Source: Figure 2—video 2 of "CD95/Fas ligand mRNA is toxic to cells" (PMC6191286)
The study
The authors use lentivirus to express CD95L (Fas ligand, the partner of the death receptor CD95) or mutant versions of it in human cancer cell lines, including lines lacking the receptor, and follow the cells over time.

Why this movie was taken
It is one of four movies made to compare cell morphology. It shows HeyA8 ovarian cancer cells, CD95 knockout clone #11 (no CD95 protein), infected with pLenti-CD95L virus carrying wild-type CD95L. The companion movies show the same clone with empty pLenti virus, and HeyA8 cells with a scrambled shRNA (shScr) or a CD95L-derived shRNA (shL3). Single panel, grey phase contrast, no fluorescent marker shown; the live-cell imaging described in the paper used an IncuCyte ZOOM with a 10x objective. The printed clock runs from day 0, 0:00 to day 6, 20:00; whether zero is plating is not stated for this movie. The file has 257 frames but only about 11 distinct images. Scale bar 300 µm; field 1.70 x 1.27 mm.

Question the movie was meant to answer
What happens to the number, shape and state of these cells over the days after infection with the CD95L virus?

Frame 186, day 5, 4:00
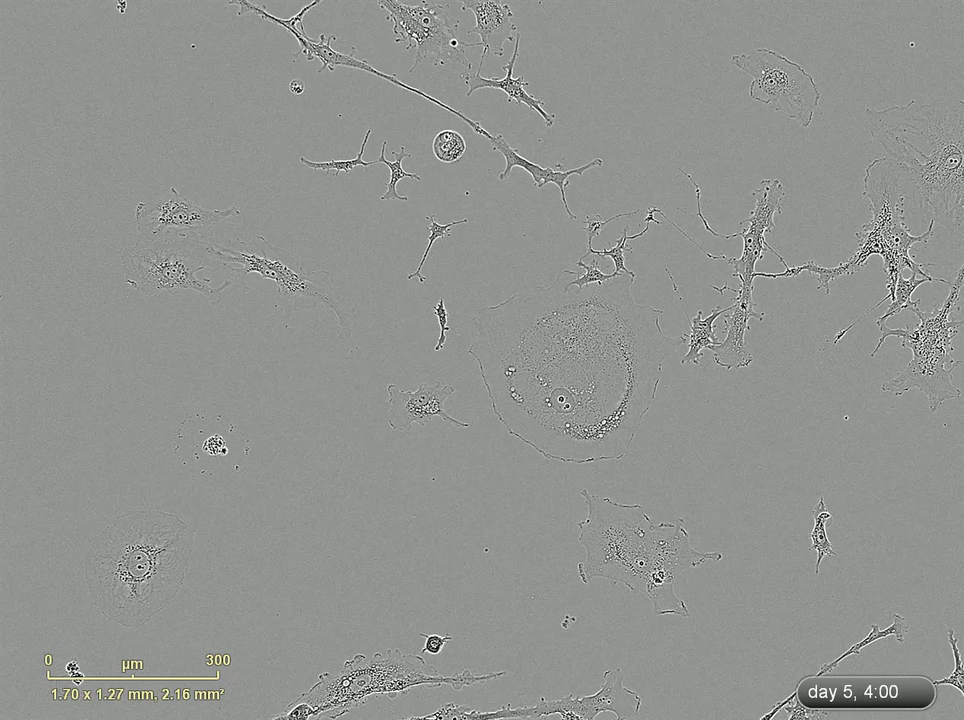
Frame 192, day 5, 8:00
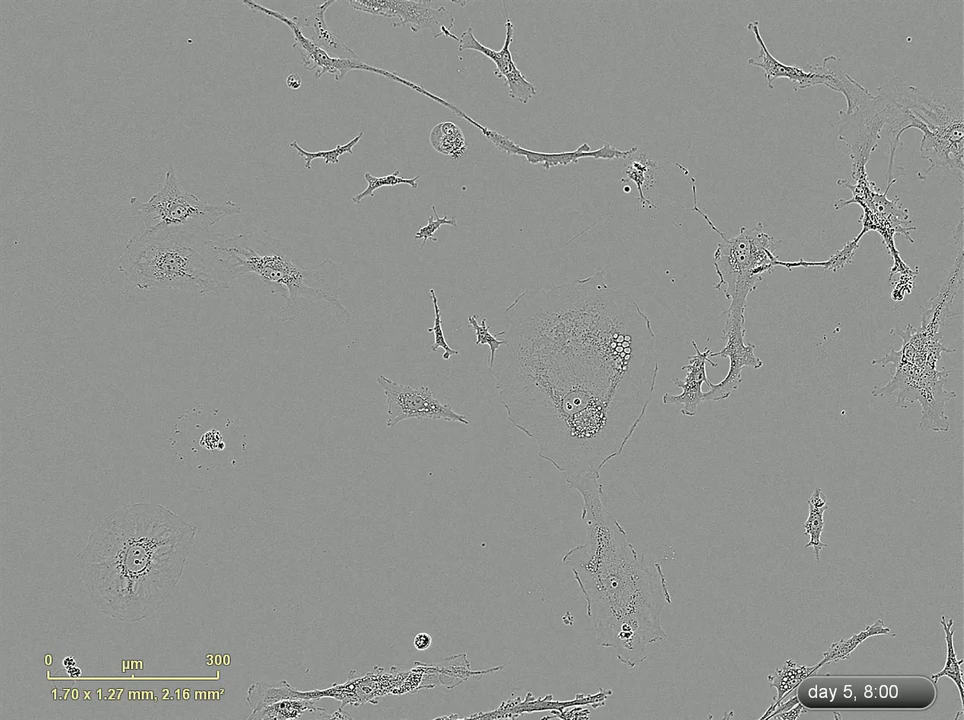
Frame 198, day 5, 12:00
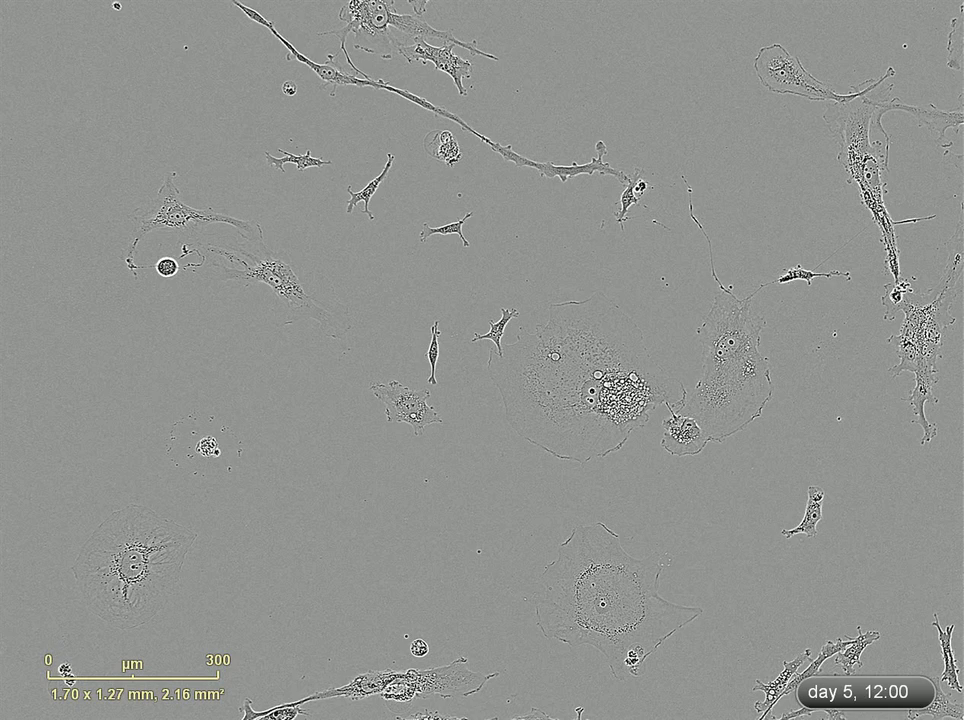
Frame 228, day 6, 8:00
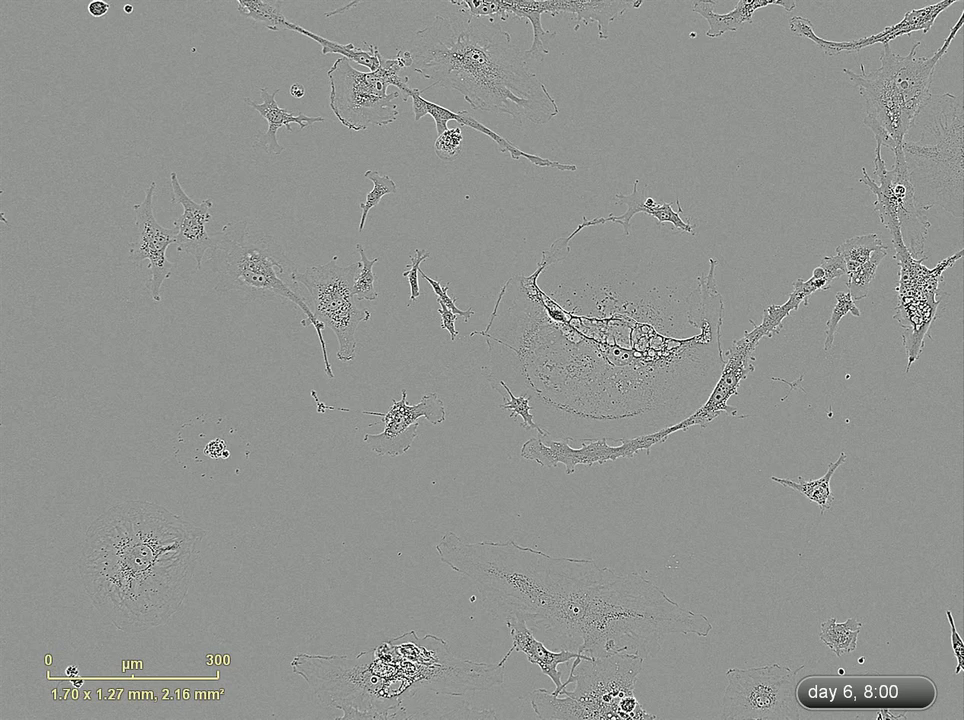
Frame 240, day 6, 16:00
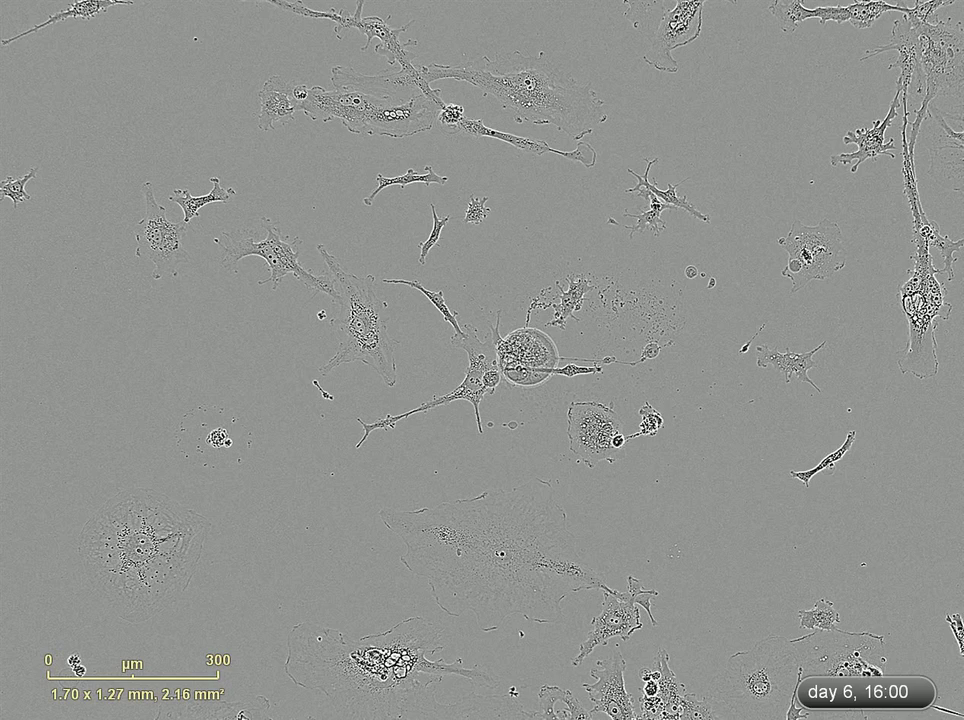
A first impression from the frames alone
Death form may depend on cell size: large cells round into smooth spheres, small cells into lobed fragments. Seen: the day 5 sphere, about 58 µm across, had a smooth outline and a visible nucleus, then clumped granules and a single pale blister. The giant followed a similar course from day 6, 16:00: a smooth sphere of about 100 µm with the nucleus still visible, then coarsened contents and a fading rim. Small cells on the left and lower left instead became compact, dark, lobed fragments by day 3. Known: apoptosis typically fragments and blebs cells, whereas oncotic or necrotic death swells and blisters them. Inference: two death programmes may run in one culture, or one programme looks different in a large vacuolated cell. The sample is only a few cells.

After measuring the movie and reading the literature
Two corpse shapes, no proven size link
Among ovarian cancer cells dying after CD95L virus infection, two late deaths did look like smooth pale balls and earlier ones like lumpy dark remains, but with only four deaths traced back to a living cell, and one broad flat cell ending as a small lumpy remnant, the movie does not show that cell size decides the form.

The tests that would decide this (a caspase reporter, a membrane-impermeant dye, volume before death, many deaths) cannot be run on a phase-contrast movie. What can be said rests on four deaths traced back to a living cell.

The first reader saw two large late cells end as smooth spheres and small cells end as dark lobed remains, and suggested that size sets the form of death. The shapes are real. The size rule is not supported, though it is not disproved.

The movie holds about 42 images at 4 h intervals, so each case can be followed. The day 5 sphere is 57 µm across at frame 186 and remains as a pale one-sided blister to frame 222. Its clumped granules were already in the spread cell at frames 174-180, so they are not a later stage of death. The central giant gains and loses vacuoles for days, retracts, and is a 104 µm sphere at day 6, 16:00; only one later distinct image exists.

The left lobed corpse was not a small cell. It was flat, with a bright body of 4,000-4,600 µm², against 5,500 µm² for the sphere-former, and within 4 h it became a compact granular body on long retraction fibres. A small upper cell was first a smooth round body and became lobed only hours later. Pale ring blisters lie beside small lobed bodies at lower left (by eye) and beside lobed clusters at two places in the shL3 movie. Smooth outlines and blisters are therefore not confined to large cells.

Against this reading, the two sphere-formers are the largest two of the four by spread area, which chance gives one time in six. They also died last, and both carried vacuoles or granules. Size, time and contents cannot be separated with four cells.

In the vector movie, two of three round bodies followed left no corpse 4 h later, as dividing cells would; the third is unresolved. Companion movies do not test the size rule.

The best reading is mixed forms and stages within an asynchronous death; whether one or two programmes run is untested. The paper prints this giant in Figure 2A at 164 h and describes activation of multiple death pathways. The nearest paper opened, PMC10105004, lists apoptotic, autophagic, necroptotic and mitotic-catastrophe features in such cells; PMC5689563 adds enlargement and a necrotic look. Mixed death forms are known. Only a weak, confounded size or vacuole hint is left.

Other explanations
Shares are of one total with the best explanation's 65%.
1. Size itself sets the form (first reader): about 10%. For: sphere-formers rank 1st and 2nd of 4. Against: L, 20% smaller than S by body outline and wider by fibre ring, went lobed; E rounded smooth first; n=4.
2. Two separate programmes (lytic and apoptosis-like) side by side, independent of size: about 20%. For: pale ghost with persisting nucleus versus dark compact body. Against: no marker; one programme can yield both looks.
3. Artefact or misreading (mitotic rounding, engulfed corpses taken for the cell's own contents): about 5%. For: rounding at (422,287), frame 78, is followed by two cells at 84, a division; S may hold an engulfed corpse. Against: S has an interphase-like nucleus and stays as a ghost for at least 24 h (frames 192-222).
Time after infection and cargo are parts of the best explanation, not separate rivals; neither can be separated from size here.

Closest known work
PMC10105004 (opened, passages), nearest: same group and system; states dying DISE cells show features of apoptosis, autophagy, necroptosis and mitotic catastrophe. Same: mixed death forms. Differs: no relation to size or single-cell history found in the passages read.
PMC5689563 (opened, passages): HeyA8, shL3; increase in cell size, ROS, DNA damage, a 'necrotic form of mitotic catastrophe'. Same: enlargement and necrotic look. Differs: no corpse form by size.
PMC5655136 (opened, passages): DISE consistent with mitotic catastrophe.
PMC5216131 (opened, passages): apoptotic cells either balloon (secondary necrosis) or break into small bodies depending on DFNA5; other cells and triggers, no size rule.
PMC8334289 (search result only): most irradiation-induced giant cells die; corpse form not read.
Searches on size and death mode gave no direct match. Left as new: only the untested size/time/vacuole association.

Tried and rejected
Local-deviation segmentation failed on flat cells; a global threshold merged S with neighbours; a locally restricted threshold worked for L, S, E, not applied to G. Circle detector dominated by nuclei and perinuclear rings: found S, did not list G; candidate finder only. Ring fit for lower-left blisters failed. Round body at (422,287), frame 78, rejected as a death: two cells there 4 h later. Body at (473,54), frame 174: no corpse at the site later. Withdrawn from my first draft: that no control sphere leaves a corpse (the frame-120 one is unresolved; a dark blob with a faint ring is near a moving cell at 132), and that corpse shape is shown not to depend on size (the ranking of four does not contradict it).

